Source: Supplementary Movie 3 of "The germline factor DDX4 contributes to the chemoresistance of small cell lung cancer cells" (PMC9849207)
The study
DDX4 (Vasa) is an RNA helicase normally linked to germ cells. The authors overexpress it, or knock it out with CRISPR, in human small cell lung cancer lines (H69AR and SHP77) and compare the cells with controls (NanoLuc for overexpression, a scrambled guide RNA, SC, for knockout).

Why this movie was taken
It is one of two movies (3 and 4) cited for the morphology of DDX4-knockout cells against controls. The file has no label, so it is unsure whether these are knockout or control cells, and which line (probably H69AR). Single panel, greyscale transmitted light, no fluorescent marker; live cells in culture. Motility films in the paper used a 10X objective on an EVOS microscope with a CO2 incubator, every 30 min for H69AR (about 48 h) or every minute for SHP77; whether this applies here is not stated. No clock or scale bar in the frames.

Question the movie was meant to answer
What shape do the cells take over time, and how do they attach to the dish, contact each other and move?

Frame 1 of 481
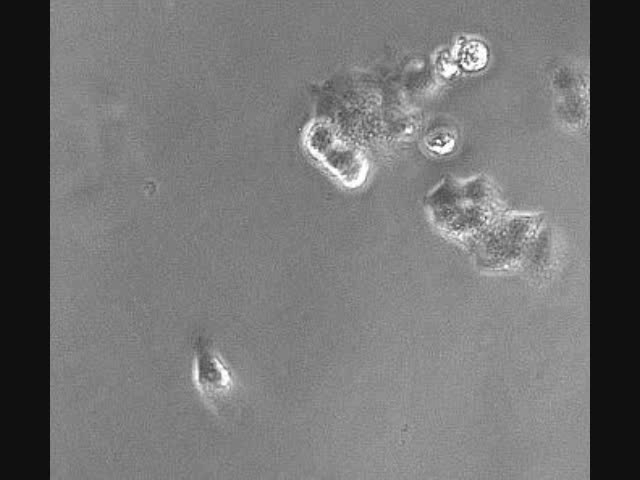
These are human small cell lung cancer cells, a neuroendocrine tumour type whose lines often grow as loose, floating clusters; H69AR, the likelier line here, is a drug-resistant derivative that grows attached. A cell's shape on the dish reflects a balance: integrin adhesions and actin-driven protrusion flatten it, actomyosin tension rounds it up, and cell-cell junctions hold it to its neighbours. The experiment asks whether losing DDX4, an RNA helicase best known for regulating germ-cell RNAs, shifts that balance. Whether these cells are knockout or control is unknown, so their behaviour cannot yet be assigned to DDX4.

At the start the population is sparse and mixed in its adhesion. Most cells sit in small islands, where low, dark, granular bodies with angular margins suggest spreading and traction on the substrate, and indistinct borders suggest close contact. Along one island, a pair of thicker cells keeps a smooth, bright-haloed edge, so they are probably less spread. Several round, highly refractile cells are weakly attached, entering mitosis or dying; one frame cannot separate these. One cell lies alone, tapered at both ends, which suggests polarity and perhaps migration, but its direction, if any, must come from later frames.

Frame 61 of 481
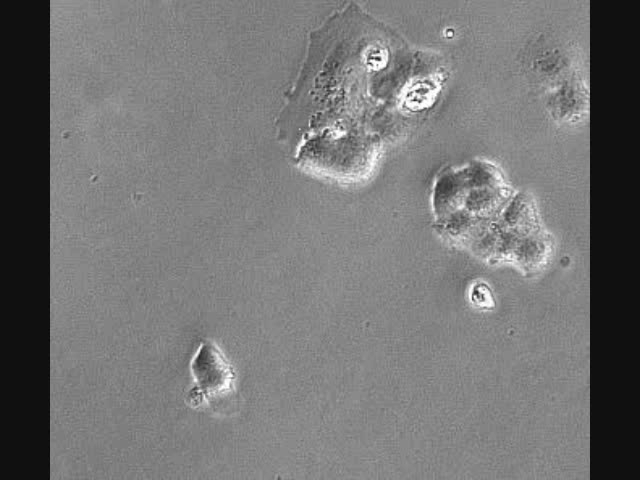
The cells of the upper island are converting adhesion into spreading. A broad, thin lamella with a jagged, ruffled edge is present early and then widens, leaving dark granules, probably vesicles or lipid droplets, around the thicker cell centre. This fits actin polymerization pushing the membrane out while new integrin adhesions hold it, although sharper focus after the first frame exaggerates the early change. The thick pair loses most of its bright rim and flattens against its neighbours, so it was capable of spreading after all.

The second island does the opposite: its two lobes draw together into a compact mass with no large lamella, probably because cell-cell adhesion and cortical tension dominate.

The lone cell stays in place despite its tapered shape, so polarity has not yet meant migration; it broadens and extends a thin fan at one end. Two refractile cells persist on the upper island without visibly dividing, while a small refractile cell newly in view approaches the second island, by crawling or by drifting.

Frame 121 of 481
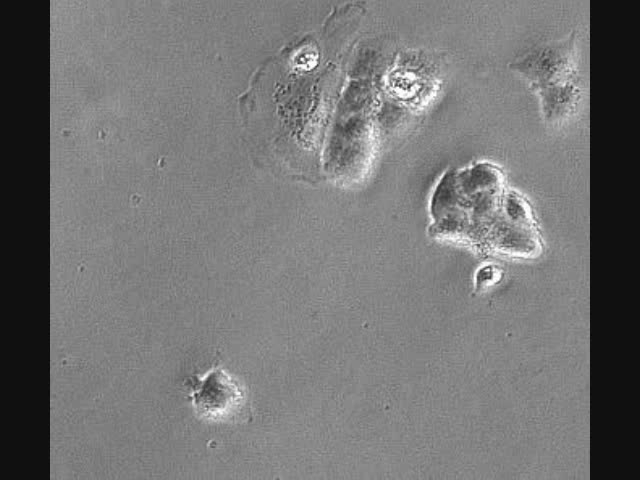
One cell of the upper island's thick pair divides. It rounds into a smooth, bright sphere by frame 72, is replaced by two separate spheres at frames 82-86, and both flatten into neighbouring dark bodies by frame 92. Mitotic cells typically loosen their adhesions and stiffen the actomyosin cortex, then respread as daughters, as here. The cells change only once every five frames; if each step is the 30 min used for H69AR, rounding to respreading takes about 2 h, plausible for mitosis. The thick cells then align into a column. The two older refractile cells stay bright without dividing, so prolonged mitosis is unlikely; weak attachment or death fits better.

The granular cell shifts away from the column, its lamella advancing outward while its upper part narrows, and one refractile cell moves with it, probably riding on top. The second island stays compact, tightening its margin into a smooth contour as if under cortical tension. The small cell edges nearer and keeps a fine, tapered tail, so it has probably attached. The lone cell widens, with a speckled lobe (a bleb or debris) on its flank, then pulls back its fan, with little net travel.

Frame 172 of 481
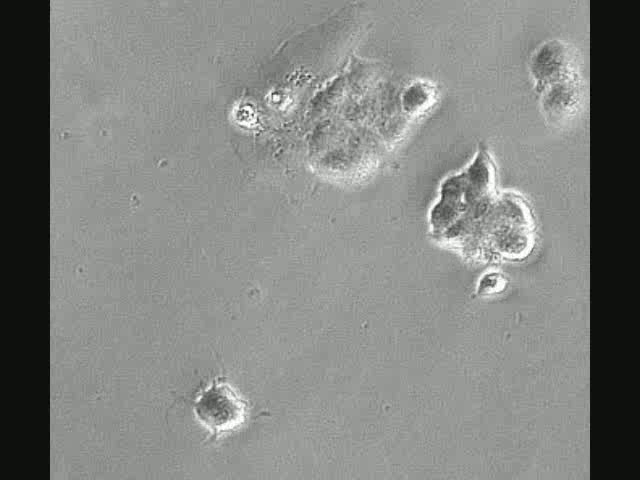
The thick column of the upper island turns into a broad, flat sheet. Its cells first bunch into lobes, then by about frame 163 lose most of their halos and visible borders, as expected if substrate adhesion and protrusion overcome cortical tension while contacts hold. One lobe stays rounded at the outer end. The granular cell shifts its protrusion: its outer lamella shrinks while a long fan persists beyond the sheet's end, which fits repolarization, perhaps under pressure from the sheet.

The refractile cell on the column disappears by frame 138, so I cannot keep calling it persistent; it either darkened by respreading or detached. A second refractile cell reaches the granular cell around frame 163, origin unseen.

The second island deepens its cleft, and one lobe pushes out a tapered tip. The small cell stops beside it without merging. The lone cell rounds, leaving thin processes, probably retraction fibres still anchored by adhesions, and the far pair also withdraws its pointed corners.

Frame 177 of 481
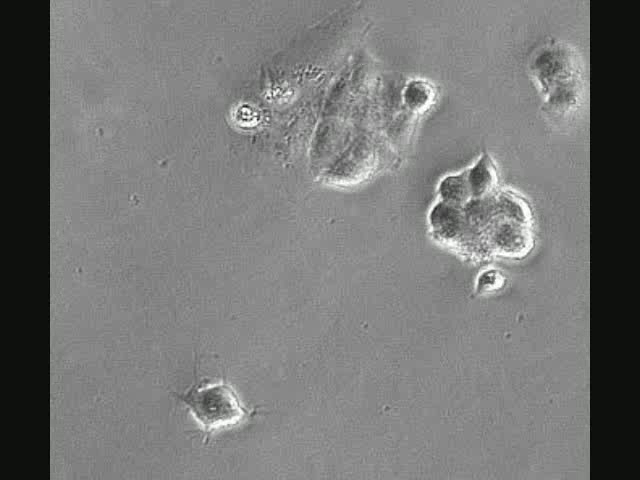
The cells keep rebalancing spreading against contraction, and they do so visibly within one imaging step. Stillness through frame 176 followed by change everywhere at 177 is the movie's ordinary rhythm, one new image every five frames, so this step is probably 30 min.

In that step the upper sheet narrows and lengthens, and borders between its cells reappear, so they probably stayed distinct all along, with softer contrast at frame 172 helping to hide them. Its outer lobe rounds further into a sphere, tethered by a thin stalk. This fits cortical contraction with some attachment remaining; mitotic entry is possible but unproven. The inner refractile cell beside the granular cell loses its bright body and looks speckled, by flattening or breaking up.

The second island stays cohesive while its cells bulge as separate rounded bodies, one still tapered. The lone cell becomes angular with several pointed processes, as if pulling against scattered adhesions, yet hardly travels.

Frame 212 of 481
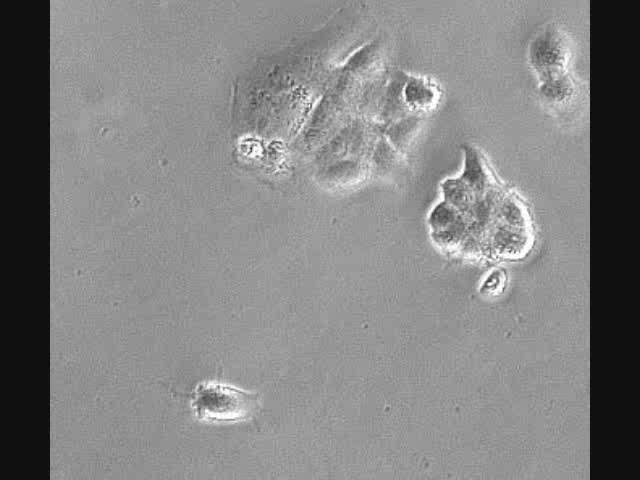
The two islands keep their opposite ways of attaching, while the lone cell appears to gain a front and a rear. It pulls in most of its scattered processes and, from about frame 200, builds a thin fan on one side. By frame 212 it is elongated, with a blunt, ruffled opposite end trailing a fibre. This fits protrusion focusing at one edge as contraction dominates the other, though net travel is still small.

The upper sheet stays flat and cohesive as its borders shift, and thin membrane spreads at its outer corner. The granular cell re-extends a broad lamella, so its earlier shrinkage was reversible. Its two refractile passengers shift back and forth, neither dividing nor clearly spreading; the inner one remains a distinct body, so complete break-up now looks unlikely. The rounded outer cell becomes irregular without cleaving, which weakens the mitosis reading.

The second island stays compact, but its tapered cell stretches into a hooked tip, probably probing the substrate while junctions hold its base. The small cell pivots alongside without integrating.

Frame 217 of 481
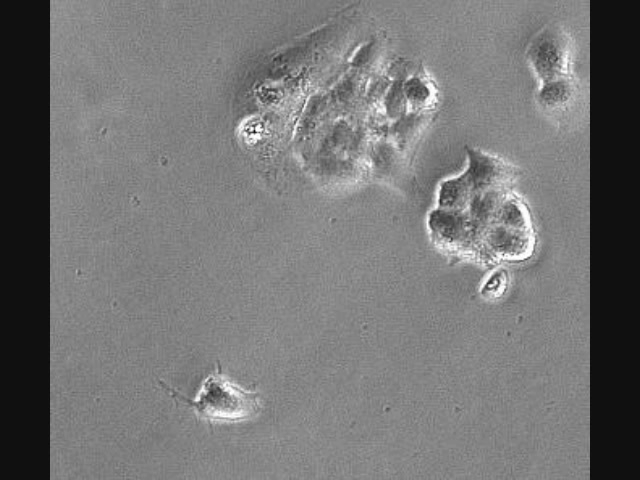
The lone cell shows how quickly its polarity can dissolve. In a single imaging step, probably 30 min, it loses its streamlined shape and turns angular, with a long, thin fibre on the side opposite its fan and a spike on its flank. It stays where it was, so the front and rear I described at frame 212 were probably a passing state, with tension still borne by scattered adhesions.

In the second island, the hooked cell widens its tip into a thin fan along the island's margin. This fits actin-driven spreading following the earlier probing, while its junctions hold. The small cell beside the island hardly changes.

The upper sheet stays cohesive with clearer internal borders, partly from focus, and its rounded outer cell loses part of its halo without dividing, so it is probably respreading. The granular cell's two passengers separate: one stays bright, while a dark, speckled body farther up the cell may be the other, though its path between the two images is unseen.

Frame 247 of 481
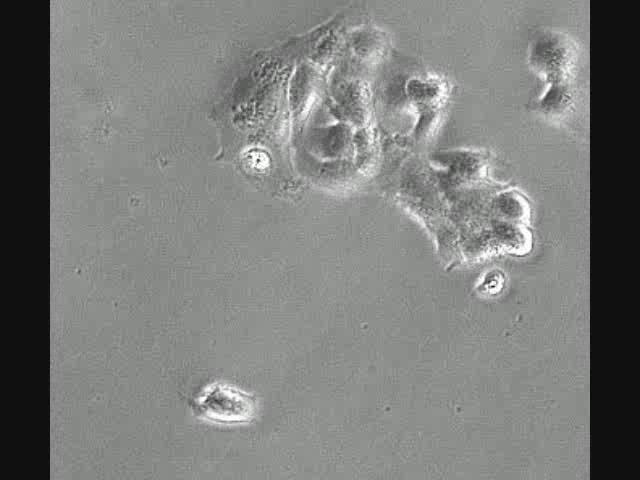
The two islands join. Cells on the facing side of the second island draw out a pointed protrusion that reaches the thin margin of the upper sheet around frames 222-231. They then flatten into a broad bridge, losing their dark, rounded outlines. The bridge's smooth, inward-curved edge, ending at a spiky corner, suggests actomyosin tension between the new contact and a substrate anchor; junction formation is likely but not visible. The second island's far side stays thick and haloed, so my contrast between spreading and compact islands was too absolute: its cells can switch locally.

Inside the sheet, a cell probably divides. It rounds into a bright sphere by frame 227, shows a dark bar like a metaphase plate at frames 232-236, then gives way at frame 237 to two refractile, blebbing bodies beside a large, clear, rounded compartment, and to flattened speckled material by about frame 247. That is about 1-2 h at 30 min per step. Death by blebbing remains possible, since the daughters blur into the sheet, and the compartment could be a bleb or a gap between cells. Nearby, the sheet thins and its outer cells separate partly.

The lone cell withdraws its long fibre and becomes a compact oval without travelling, as expected if it loses anchors while contractility persists.

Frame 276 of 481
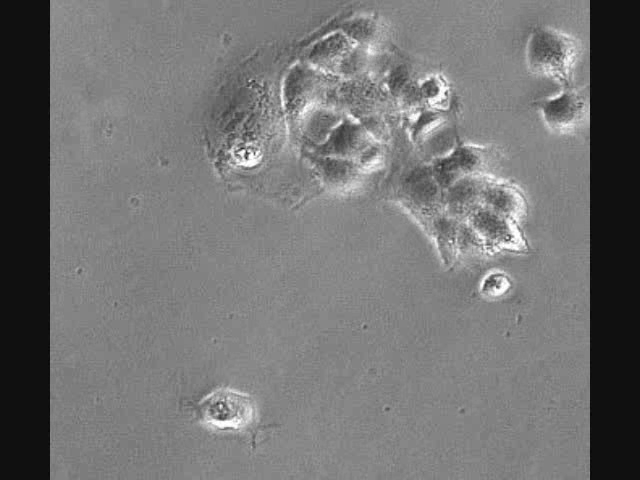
The merged islands hold together, so the contact made at the bridge is mechanically stable. Its inward-curved edge and anchored corner persist throughout, as expected if actomyosin pulls along the free margin while the corner adhesion resists. Separate dark cell bodies re-emerge inside the bridge by frame 276, so its cells flattened without losing their identity. The second island's far side also gives up its smooth, haloed contour for an angular, pointed corner, probably because new substrate adhesions are taking the load from cortical tension.

Inside the upper sheet, one dark cell draws away from its neighbours, and a smooth, featureless patch beside it gains a sharp rim, most clearly at frames 262-276. It looks like the start of an opening between cells, though a very thin, flat cell region can't be excluded.

The granular cell widens a thin lamella into the notch beside the sheet, ending in a spiky margin. Its refractile passenger shifts back and forth and briefly dims near frame 271 without dividing, which fits a weakly held cell riding on top.

The lone cell turns from oval to peaked to rounded, then flattens with fine fibres at opposite ends, still without travelling. The far pair draws apart but stays joined by a narrow strand, so its contact resists the pull.

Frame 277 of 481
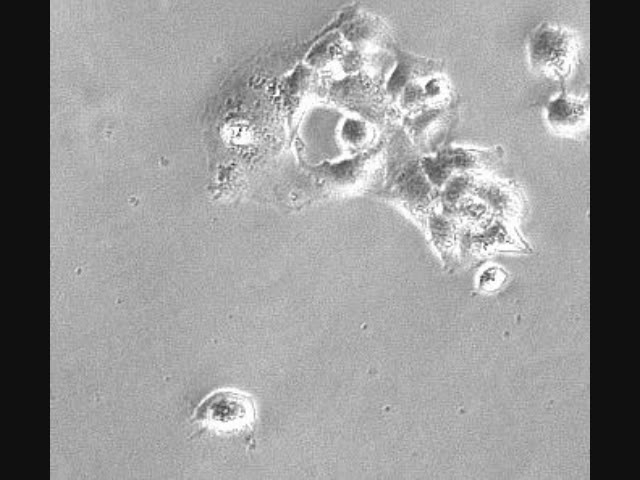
A cell inside the upper sheet rounds up in one imaging step, probably 30 min. The dark, angular cell becomes a haloed sphere at the edge of a large, smooth, clear compartment, where the featureless patch beside it was already parting. The sphere suggests cortical contraction with loss of adhesion, as in mitotic entry or early death. As the cell draws in, the compartment widens and gains a bright, continuous rim; a hole between neighbours fits best, but a giant bleb or swollen vacuole isn't excluded.

The sheet and bridge otherwise hold, with the inward-curved edge and pointed corners still anchored, so the local rounding does not break the merged island. The granular cell keeps its lamella while its refractile passenger shifts inward. The lone cell rounds up, leaving only short fibres and fragments where its longer process was anchored, and the far pair's lower cell draws in its point while their strand persists. A jump in brightness strengthens every halo, so part of the new contrast is not biological.

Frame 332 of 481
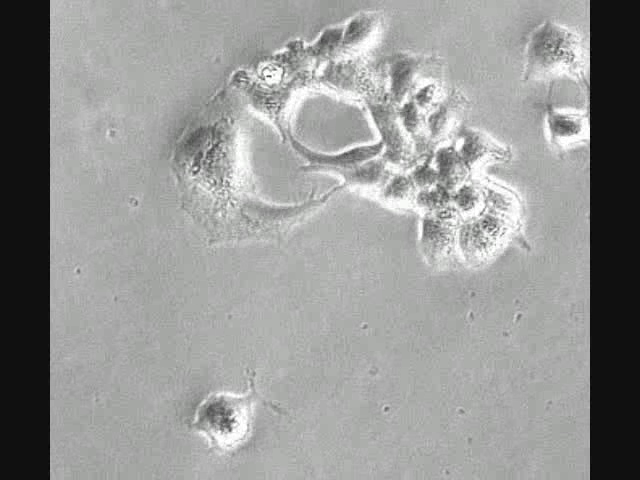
The merged sheet is pulling open from within while its outer contacts hold. The clear compartment first narrows, as the rounded cell beside it divides and respreads, then enlarges again to more than twice its area between frames 299 and 314, becoming a taut polygon as plain inside as the bare dish. By frame 323 a second opening parts the sheet from the granular cell, which shifts outward but stays joined by thin arms and fibres. Both now look like gaps between cells rather than a bleb or vacuole, probably widened as actomyosin tension pulls along their rims.

The rounded cell was probably in mitosis: a bar crosses it at frames 282-286, resembling a metaphase plate, and smaller bodies replace it by frame 295, though two daughters aren't clearly resolved. A second-island cell rounds likewise at frames 292-301, then gives way to speckled material, another possible division.

The refractile passenger crosses onto the sheet side and stays there. The second island gives up its spiky corner for rounded, spreading lobes. The small cell beside it becomes fully round by frame 302, then is gone at 307, when a similar refractile cell appears free on the island's far side for one image; it most likely detached. The lone cell extends a long, thin process, then retracts it without travelling, so probing alone doesn't give it lasting traction.

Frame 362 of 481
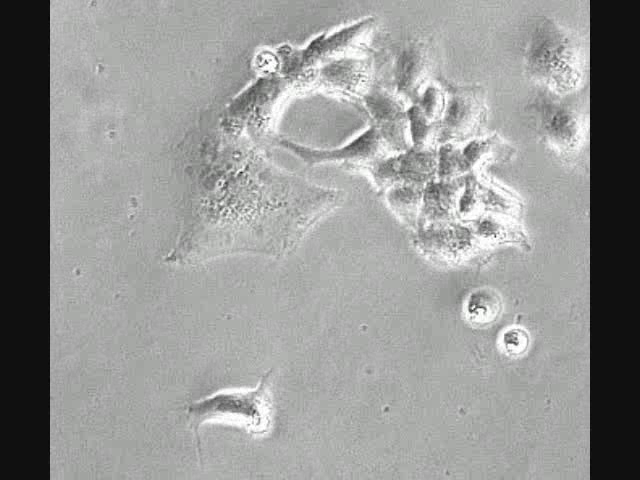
The granular cell closes the gap it had opened by spreading back into it. Its arm loses contact with the bridge by about frame 342, and a thin lamella then fills the space by frame 352, consistent with actin-driven protrusion once that tension is released. Its outer margin is drawn to a sharp corner between inward-curved edges, as if contractile arcs were pulling on a few strong adhesions. The inner opening persists, so the cells around it hold without sealing it.

A bridge cell probably divides: it rounds by frame 342, shows a plate-like bar at 347, breaks into a blebbing cluster at 352 and flattens by 357. The same order of sphere, bar, blebbing bodies and flattening was seen in the sheet at frames 227-247, so blebbing here probably belongs to cytokinesis rather than death. A second-island cell also rounds within a halo by about frame 337, then partly relaxes by 362 without dividing.

The lone cell stretches into an arched body between anchored processes. The far pair flattens and closes its gap. Two refractile cells, new to the view, change position widely between frames, so they are probably drifting rather than crawling.

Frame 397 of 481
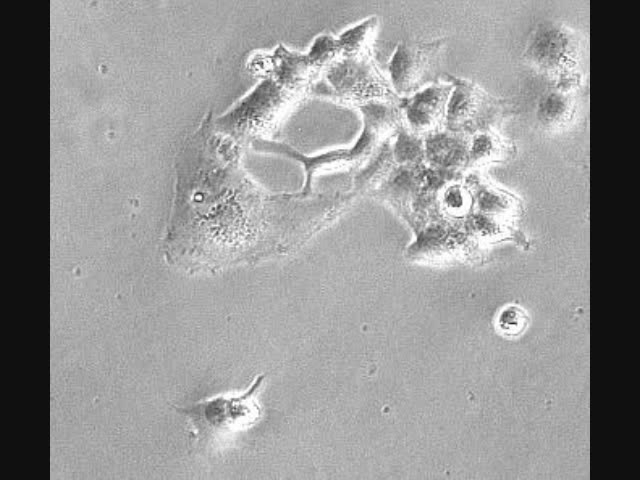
The granular cell rejoins the bridge, but its seal against the sheet fails. Its inner arm reaches the bridge by about frame 379, arching over a small gap left between arm and sheet, and its outer edge then straightens into one continuous margin, losing the sharp corners, as if the load were now shared along the edge. Behind it, the overlap with the sheet pulls apart from about frame 377 and opens by frame 387 into a second smooth-rimmed gap. The cell strip between these and the older opening thins into a Y-shaped strand, one arm still tied to the granular cell. Actomyosin tension on a few persistent contacts would explain this. The closure I described at frame 362 was therefore temporary.

In the second island, the cell that had rounded earlier and partly relaxed tightens again into a haloed sphere by frames 372-381 and persists undivided. It may be rounding for mitosis, but such a long stay is unlike the brief divisions seen so far.

The lone cell compacts, withdraws its long lower fibre and spreads a faint fan. Two apposed rounded bodies show inside it at frame 397, two nuclei or an unfinished division, although it never became a full sphere beforehand.

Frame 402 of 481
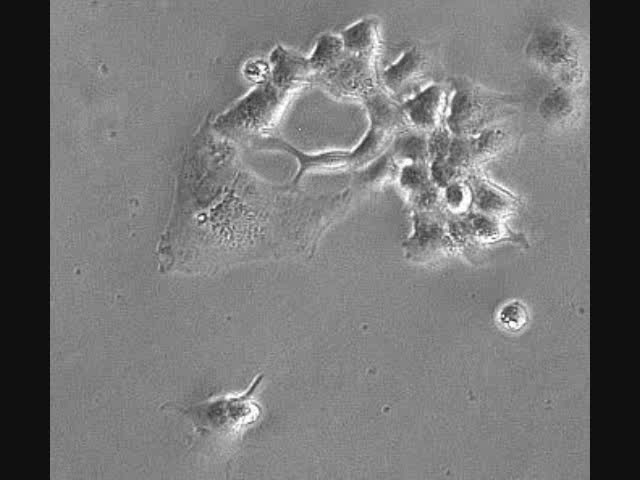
The granular cell's outer edge goes back to carrying tension at a few points. Within one imaging step, probably 30 min, its margin gains a sharp corner, with inward-curved edges running from it toward the bridge and along its free side, so the shared load I described at frame 397 was brief. The three openings behind it all persist, the Y-shaped strand still dividing them. Their rims look softer, but the whole image darkens and loses halo at this step, so that does not show lamella spreading in.

In the second island, cell bodies stand out more separately, and the inner corner loosens into a thin, spread margin. Its uppermost cell sends faint processes toward the far pair, with contact unresolved. The haloed sphere's rim narrows without division, partly through the same contrast change.

The lone cell keeps two rounded, dark, granular bodies side by side within one outline, so the hint of two nuclei or two closely apposed cells stands; its anchored process and faint fan remain.

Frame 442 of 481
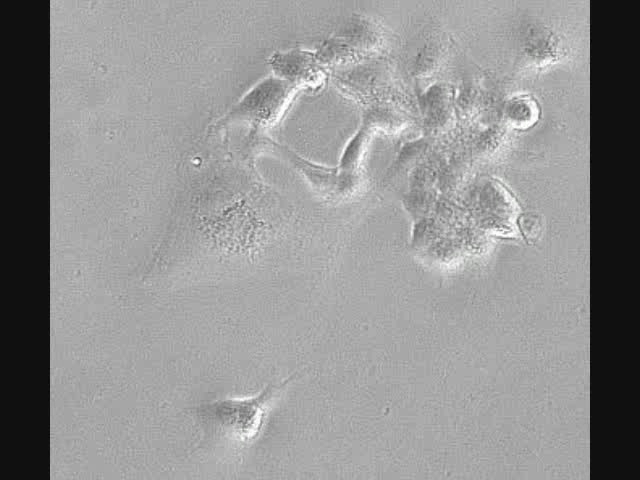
The second island appears to recruit loose neighbours while its own cells flatten. A process at its pointed corner lengthens and meets the shrunken, speckled drifting cell by frame 422, then shortens, bringing that body against the island by frame 435. This fits adhesion followed by actomyosin reaction in the process, though the join itself is unseen. The far pair's lower cell pulls away from its partner: it becomes a haloed teardrop at frame 432, then a sphere beside the island's uppermost cell at 437, still tethered by a thin strand. Lost adhesion or mitotic rounding would explain this.

The island's haloed sphere, round for about 5 h, broadens by frame 422, gives way to small bright bodies at frame 429, then merges into the flattening mass. Division is possible, though slow, and daughters aren't resolved.

In the sheet, the smaller, bridge-side gap beside the Y-strand closes, while the large opening changes shape without clearly shrinking. A new gap forms between bridge and second island, so tension shifts rather than disappears. The lone cell extends a longer fibre without travelling; its two rounded bodies stay together with no visible boundary, which favours a cell with two nuclei. Softer focus and a brightness shift at frame 442 exaggerate the final flattening.

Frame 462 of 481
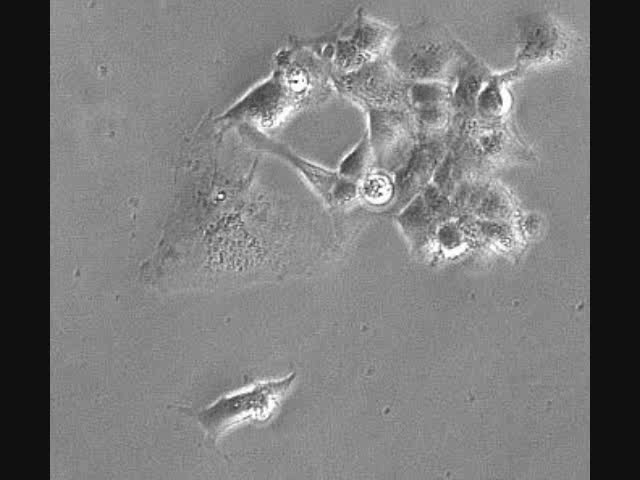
The bridge heals the gap that had opened toward the second island, while the large inner opening stays unsealed under tension. A small, rounded clear space remains between the two groups around frames 452-459, then fills with flat cell material by frame 462, which fits lamellae spreading over bare dish and renewing contacts. The gap behind the granular cell loses its outer rim at the same step, so that cell has probably spread into it as well. The large opening becomes more angular, with taut rims.

A speckled, haloed sphere appears fully formed at the bridge's corner by frame 449, shifts slightly toward the second island by frame 452, then stays. It looks most like a drifting cell that landed, though a rounded bridge cell isn't excluded; no plate or division is visible.

The far pair's lower cell stays rounded, keeps a strand to its partner and shows dark bars inside at frames 452-461, which could be condensed chromosomes and favours mitosis. A second-island cell rounds at the outer margin from about frame 452 and remains dark within a partial halo. The lone cell stretches between a pointed end and a broad, fibred end, gaining polarity with little travel. Sharper focus exaggerates the change in borders.

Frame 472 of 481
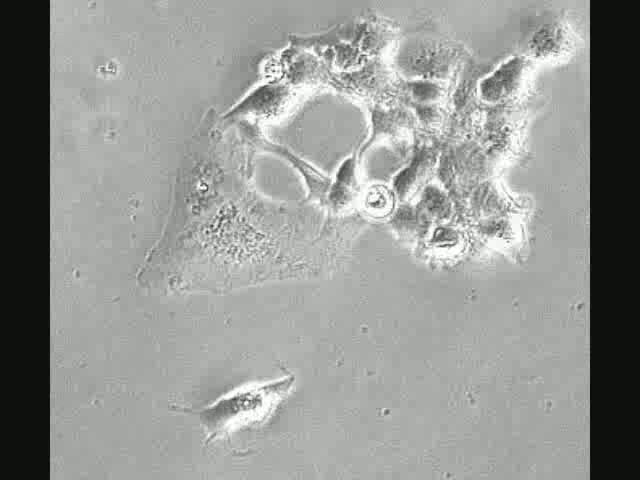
The sheet cells are parting again under tension, so closing one gap has not relieved the merged island. By frame 467 a lens-shaped gap reopens where the granular cell had spread over the space beside the Y-strand, and by frame 472 it is a taut oval. A second rounded clear space appears beside the speckled sphere at frame 472, within one imaging step (probably 30 min), where flat material lay before. Contraction along persistent contacts could open both, although a brightness and contrast jump sharpens their rims. The granular cell keeps its broad attachment outside the tear.

The far pair's lower cell probably completes mitosis. After staying round for about 3 h, it breaks into a bright, ruffled, irregular mass at frame 467, then at 472 is an angular, lobed dark body reaching its partner. Simple respreading is possible, since no furrow is resolved.

The speckled sphere stays round while its contents look more condensed, which fits mitosis or death. The rounded second-island cell shows an angular inner fold within its halo, but no resolved plate. The lone cell stays anchored by its fibres without travelling.

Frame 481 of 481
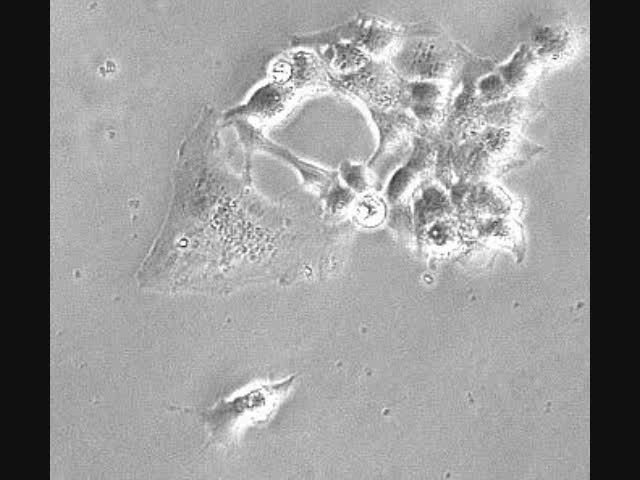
The merged island ends the movie still trading tension against spreading. All of the change falls in one imaging step, at frame 477, probably 30 min. Cells beside the speckled sphere reshape to narrow the newer clear space to a slit, while the granular cell's tear loses its crisp rim and is split by a thin strand, which fits lamella creeping back in. The large opening stays taut.

The far pair's lower cell is replaced by two dark bodies with a bright border between them. After its long rounding and ruffled collapse, daughters are the likeliest reading, though an uncovered neighbour remains possible. The speckled sphere shifts slightly without cleaving. The second island's folded cell keeps part of its halo around a ring-shaped dark interior, so mitosis and death both remain open.

The lone cell compacts over its anchored fibre without travelling. Cells here remodel contacts far more than they migrate, but without genotype this cannot be assigned to DDX4.

